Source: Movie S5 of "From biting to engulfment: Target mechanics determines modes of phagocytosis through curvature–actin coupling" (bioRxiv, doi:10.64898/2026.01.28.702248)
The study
The authors combine computer simulations of two deformable vesicles with experiments to ask how the mechanical properties of a target affect the way a phagocyte interacts with it. The experiments use macrophages with artificial vesicles or lymphoma cells, and zebrafish embryos.

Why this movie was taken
It is one of several examples of live macrophages meeting lymphoma cells, a physiological target whose individual stiffness was not measured. J774A.1 mouse macrophages stably express Lifeact-mScarlet3, which labels filamentous actin (shown in green). Raji human B lymphoma cells are stained with the viability dye Calcein AM (shown in magenta). Anti-CD20 (rituximab) and anti-CD47 antibodies were added to the medium. Single panel, spinning-disk confocal, 40x objective, 37°C. Images were taken every 20 s; the printed clock (h:min:s) runs from 00:00:00 to 00:17:00. Scale bar 10 µm.

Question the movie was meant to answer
How does the macrophage interact with the antibody-coated lymphoma cell over time, and what happens to the macrophage's actin, and to the shape and position of the target?

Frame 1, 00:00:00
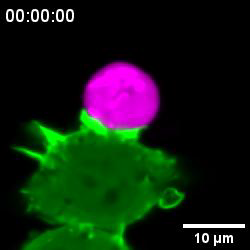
The macrophage has already engaged the lymphoma cell and is building an actin-rich contact against it, but engulfment has barely begun. Rituximab bound to CD20 on the Raji cell should present Fc tails to the macrophage's Fcγ receptors. Anti-CD47 may block the "don't eat me" signal through SIRPα, but it can also act as an opsonin: in related assays anti-CD47 alone, itself bound by Fcγ receptors, led macrophages to attack Raji cells (PMC12716991). In other Fc-receptor systems, this signalling drives Arp2/3-dependent actin branching, which pushes a cup of membrane around the target until it closes. The cup has to work against the target's tension and stiffness, so the cell may be swallowed whole, squeezed, nibbled (trogocytosis) or released; the movie tests which.

Here Lifeact is far brighter at the contact than in the macrophage body, in two patches flanking a weaker centre. One patch has started up the target's flank, probably as the edge of an early cup, although a single optical section cannot show whether they join into a ring. The Raji cell, about 11–12 µm across, remains nearly round with at most slight flattening at its base, and its retained calcein indicates an intact, living cell. The macrophage also carries actin spikes and a small actin-lined loop away from the target, perhaps a ruffle or macropinocytic cup, so its cortex is active elsewhere too. A second macrophage touches its far side.

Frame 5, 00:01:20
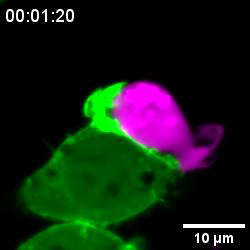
The macrophage is wrapping the lymphoma cell from one side only, and the target is deforming and shifting instead of being enclosed symmetrically. Its flank patch has grown into a thick actin-rich arm, reaching nearly to the target's top within 80 s, which supports the earlier reading of an early cup edge. The opposite patch has thinned into a line along a lengthening contact, so no matching arm rises there. The macrophage's distant spikes and loop have largely gone, perhaps because actin and membrane were redirected to the cup.

The Raji cell's flank flattens and briefly dents against the arm as the cell slides away from it and becomes pear-shaped. Its far end extends a calcein-filled foot and a thin, changing loop. A faint protrusion was already there at 20 s, before the main elongation, so the lymphoma cell may be sending out its own ruffles; cytoplasm squeezed out by the arm is the alternative. Strong calcein in the body argues against lysis.

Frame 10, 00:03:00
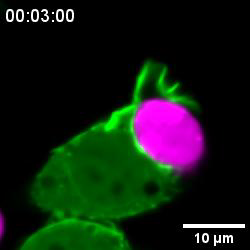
The macrophage converts its thick actin arm into a thin, ruffling sheet, and the lymphoma cell recovers its shape instead of being squeezed further. At 1:40 the arm is still massive, with a scalloped edge pressed into the Raji cell. Within 20 s it has thinned to a crescent over the target's top, probably through local disassembly and spreading of its actin network. The crescent then lifts partly off the target, and by 3:00 it has become upright folds, with one strand along the far shoulder. The sheet has advanced but holds the target loosely, and the opposite side still has no matching arm.

As the arm thins, the target's dent smooths and its foot shrinks to a bud and tail, leaving a smooth oval. This timing strengthens the squeezing explanation, although active retraction of its own protrusion remains possible. The target has shifted about 3 µm along the macrophage, whose body now cradles it in a shallow, actin-lined cup. Strong calcein suggests it remains intact, and it is not enclosed in this plane.

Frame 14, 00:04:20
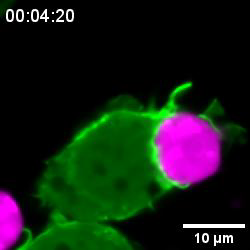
The macrophage gathers its loose folds back to the contact and grips the lymphoma cell more evenly. The folds collapse into a dense actin mass at the near shoulder by 3:40. By 4:00 a thick crescent has formed against the target, scalloping its edge locally, probably where actin protrusions push or adhesions pull; other macrophages indent soft IgG-coated beads with discrete actin "teeth" (PMC8585483). By 4:20 Lifeact lines the whole contact and a thin lip curls beneath the target, the first sign of the missing opposite arm. Faint sheets also touch the far shoulder. Only macrophages express Lifeact, so these are probably parts of its cup joined outside this plane, and the wrapping may be more complete than one section shows.

The Raji cell rounds up and moves about 4 µm, almost all of it sideways around the macrophage and less than 1 µm away from it. The macrophage is therefore turning or dragging the held cell along its surface rather than pushing it off; the target's strong calcein argues against rupture. At 4:00 a dim, thinly actin-rimmed dome swells beyond the macrophage's bright cortex, then shrinks. This resembles a bleb, suggesting myosin-driven cortical pressure, although an out-of-plane ruffle is possible.

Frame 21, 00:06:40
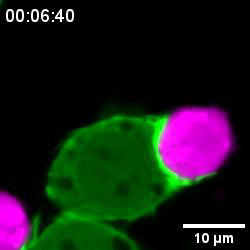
The macrophage makes its most complete cup so far, then loses most of it, so this engulfment attempt stalls. By 5:00 Lifeact is massed on both flanks of the lymphoma cell, finally giving the missing arm, and the target narrows between them to an oval. Within 20 s the upper arm shrinks to a wedge and the far-shoulder sheets vanish; any wider wrapping was temporary. Probably the actin network disassembled or slid back before the rim could close. By 6:40 the macrophage holds only the near side, with a thick actin crescent and a thin lip beneath the target.

The Raji cell rounds up, its cross-section widens by about a third from its 5:00 minimum, and it ends about 1–2 µm farther out, consistent with released squeezing, although tilting through the focal plane could contribute. Faint calcein-filled buds change on its free surface even after the cup retreats, favouring its own blebs or ruffles over squeezing alone. From 4:40 a small, dim calcein-filled piece also lies 1–5 µm clear of the cell, probably a shed bleb or a bud joined outside this plane. The body stays bright, and no calcein is evident inside the macrophage, so neither lysis nor nibbling is apparent.

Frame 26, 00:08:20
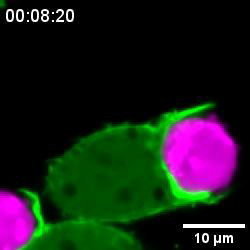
The macrophage starts a second engulfment attempt, now on both flanks at once, but its arms outrun their hold on the lymphoma cell. At 7:00 Lifeact still lines the whole contact. Within 20 s it fades by about half at the cup base and concentrates in two advancing arms. In macrophages taking up large IgG-coated beads, actin likewise clears from the base as the arms advance, because PI3K products recruit GTPase-activating proteins that switch off Rac and Cdc42 there (PMC4634337); the same is probably happening here, perhaps freeing actin for the rim. By 8:20 actin again lines part of the base, so the clearance is not yet a committed step.

The arms overshoot instead of curving around the target. The lower one reaches out nearly straight, then splits by 8:00 into a thick pad gripping the Raji cell and a loose outer strand; the upper one folds, then thins into a sheet standing off the surface. Protrusion is evidently not limiting, so adhesion may be.

The target shifts about 2 µm, mostly sideways along the macrophage, and flattens slightly beside the lower pad. It otherwise stays round, bright and budding. The neighbouring macrophage also raises an actin arm against another Raji cell.

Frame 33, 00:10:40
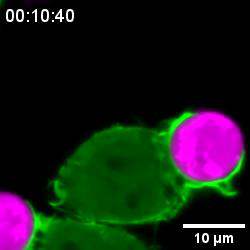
The macrophage shifts its engulfment effort from one flank to the other, so the cup advances on one side while losing ground on the other. The standing upper sheet folds down and joins a thick actin crescent by 9:00, then shrinks to a weak remnant by 10:00. The lower lip meanwhile lengthens beneath the lymphoma cell and splits again by 10:20. One branch lies against the target and reaches its far flank by 10:40; the other curls free. This supports adhesion as a limit: probably only the branch with engaged Fcγ receptors can zipper along the surface. Actin fades from the cup base again, while a short upper crescent returns.

A dim calcein-filled dome appears beneath the retreating upper actin at 9:20, a bud remains exposed there at 10:20, and it is gone by 10:40. With no clear calcein fragment in the macrophage, retraction or movement out of plane seems likelier than nibbling. The Raji cell ends bright, smooth and round, about 1–2 µm farther out, so its shape changes are still reversible.

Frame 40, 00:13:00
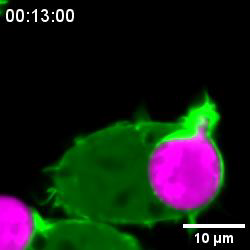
The macrophage breaks the stalemate and wraps the lymphoma cell almost completely, then squeezes it inward past a narrowing ring of actin. By 11:20 the lower branch lines the Raji cell's far flank while its loose outer strand has withdrawn, as expected if only the adhering sheet keeps advancing. Within the next 20 s the upper flank catches up, and by 12:00 the macrophage surrounds the target in this plane. Dense actin presses on both sides of the target's top, but only a thin layer bridges its tip until 12:40, when the bridge becomes dense.

The flanking actin then tightens. The Raji cell becomes pear-shaped, then by 12:40 a round body with a neck about 1–2 µm wide. The body ends 5–6 µm from its 10:40 position, seated deep in the macrophage's outline, while the neck shortens from about 4.5 to 3.5 µm under a spiky actin mass. Actin is thick around the neck but thin around the enclosed body, suggesting a contracting rim that pushes the target inward. In other macrophages myosin II helps close the cup, and soft beads can be drawn to a dumbbell before suddenly going in (PMC8585483).

Calcein remains strong, arguing against lysis. The neck still joins the body, so it may be drawn in or pinched off; complete closure is not established in one plane.

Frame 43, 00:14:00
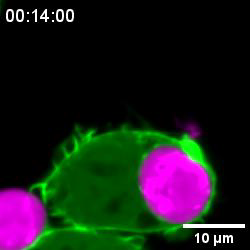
The macrophage closes its cup over the lymphoma cell and apparently severs the neck. By 13:20 a continuous actin cap separates the body from a small calcein remnant ringed by Lifeact, while a dimmer calcein-filled piece lies just outside in line with it. No calcein showed beyond the actin at 13:00, so this piece appears within 20 s. By 13:40 the ringed remnant is gone from the plane, while the outer piece persists through 14:00. The simplest reading is that the neck was pinched off and partly expelled, so the macrophage keeps the cell and leaves a scrap behind, the reverse of nibbling. A bud of this repeatedly budding cell moving into the plane, or a thin tether outside it, remains possible.

The outer actin then collapses into a compact plug that dents the Raji cell's shoulder, as expected if contraction outlasts closure before the network disassembles. Actin elsewhere around the target stays thin. The body is still about 12 µm across and strongly calcein-bright, so any membrane wound must have resealed, and the cell appears swallowed alive. As the plug shrinks, spikes and ruffles increase on the macrophage's opposite side, perhaps because actin is freed for reuse there.

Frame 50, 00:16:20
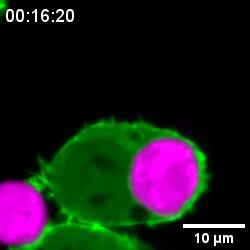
The macrophage shrinks its closure plug, then spreads a second, transient actin coat around the swallowed lymphoma cell. The plug roughly halves by 14:40 but stays bright, and by 15:00 Lifeact extends from it as a thick band along the Raji cell's outer face. By 15:20 Lifeact nearly encircles the target. By 15:40 it is very bright on the lower part of the inward face and modestly raised on the rest; it is patchy by 16:00 and largely gone inward at 16:20. The order suggests a wave running from the old mouth around the phagosome, and actin so far inside strengthens the case for a closed phagosome. It resembles the "actin flashes" of other macrophage phagosomes, which depend on Arp2/3 and often last a few minutes (PMC2920849). Brief coats and strong compression also follow uptake of soft IgG-coated beads (PMC8585483), and phagosomal actin can hinder lysosome fusion (PMC7744523).

The Raji cell flattens beside the thickest actin and is drawn to a blunt corner, most elongated at 15:20, consistent with squeezing; the corner softens as the coat clears. Its outline is also slightly elongated again at 16:20, so shape does not follow coat brightness exactly. Its bright calcein shows no sign of lysis. The outside scrap fades from view, through dye loss or movement out of plane.

Surface spikes are sparse during the flash and return as it fades, weakly supporting a shared actin pool. The macrophage also extends actin strands toward the neighbouring Raji cell, possibly probing a next target.

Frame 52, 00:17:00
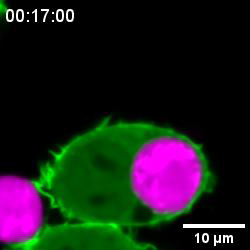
The macrophage finishes shedding the actin coat from its phagosome, and the swallowed lymphoma cell relaxes back toward a sphere. The last thick Lifeact band, between the Raji cell and the macrophage's outer surface, thins steadily over 40 s to little more than ordinary cortex with one small ruffle. As it goes, the target's flattened side and blunt corner round out, from about 15% longer than wide to about 7%. This fits squeezing by the actin flash and suggests that the deformation was elastic, or nearly so, on this timescale, although a cell turning within one optical plane could add to the change. The Raji cell remains brightly calcein-filled, so it ends the movie engulfed and apparently intact; killing and digestion, if they follow, come later. The near-saturated signal could hide a slow leak.

Actin now builds on the macrophage's opposite side, where ruffles thicken and a thin strand keeps touching the neighbouring Raji cell. Fcγ receptors may be engaging there, but no cup forms and that cell stays round. The timing again fits, without proving, reuse of a shared actin pool.

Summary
The macrophage swallows a living lymphoma cell whole after repeated, uneven attempts. Rituximab probably engages its Fcγ receptors, and anti-CD47 may lift the SIRPα brake or add to the opsonin; the actin cup then pushes, grips and squeezes. At 0:00 Lifeact is concentrated at the contact. By 1:20 one thick arm deforms and displaces the Raji cell, then thins into loose folds by 3:00. Actin masses on both flanks at 5:00, but the cup retreats by 6:40. Two new arms overshoot the target by 8:20, and progress alternates between flanks until 10:40. Only then does the cup surround the target (12:00), squeeze it to a body with a narrow neck (12:40) and apparently close (13:20), leaving a calcein-filled scrap outside. The closure plug has roughly halved by 14:40; a second actin coat spreads from 15:00, peaks near 15:40 and is gone by 17:00. The Raji cell ends nearly round, inside the macrophage's outline and strongly calcein-bright.

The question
The movie answers it clearly for this pair. The macrophage engulfs the antibody-coated cell whole; no calcein fragment appears inside it, whereas one is plain in the companion movie of a bitten lymphoma cell. Actin moves from a patchy contact (0:00) to a one-sided arm (1:20), unstable paired arms (5:00, 8:20), a surrounding cup (12:00), a closure plug (14:00) and a transient coat (15:00–16:20). Before engulfment the target is dented and carried mainly sideways, some 50–60° around the macrophage, with only about 1–2 µm of outward movement. It is then necked at 12:40, drawn 5–6 µm inward by 13:00 and rounded again by 17:00. Complete sealing is only partly shown, because one optical plane could miss an opening. Without stiffness measurements or control targets, the movie cannot show how mechanics or either antibody determined this outcome.

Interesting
First, cup closure may trim the target: a scrap appears outside as the neck separates at 13:20, and it stays through 14:00. The macrophage may sever a protrusion while the body reseals. I am only fairly sure, because this cell also forms buds and loose pieces earlier and the scrap's origin is not seen directly; volumetric imaging with a Raji membrane label and an impermeant dye would test severing and wound repair.

Second, the coat at 15:00–16:20 resembles a phagosomal actin flash (PMC2920849) and seems to spread from the old mouth; the target flattens beside it. It may squeeze the contents, as reported for soft beads (PMC8585483), or delay lysosome fusion. I am sure of the coat, less of its role; acute Arp2/3 inhibition after closure, with a lysosome marker, would test this.

Third, the lip splits at 8:00 and 10:20, and the branch touching the target advances while the free one withdraws by 11:20. Adhesion, rather than protrusion, may limit engulfment. I am moderately sure from one event; varying rituximab density or blocking integrins while measuring stalls would test it.

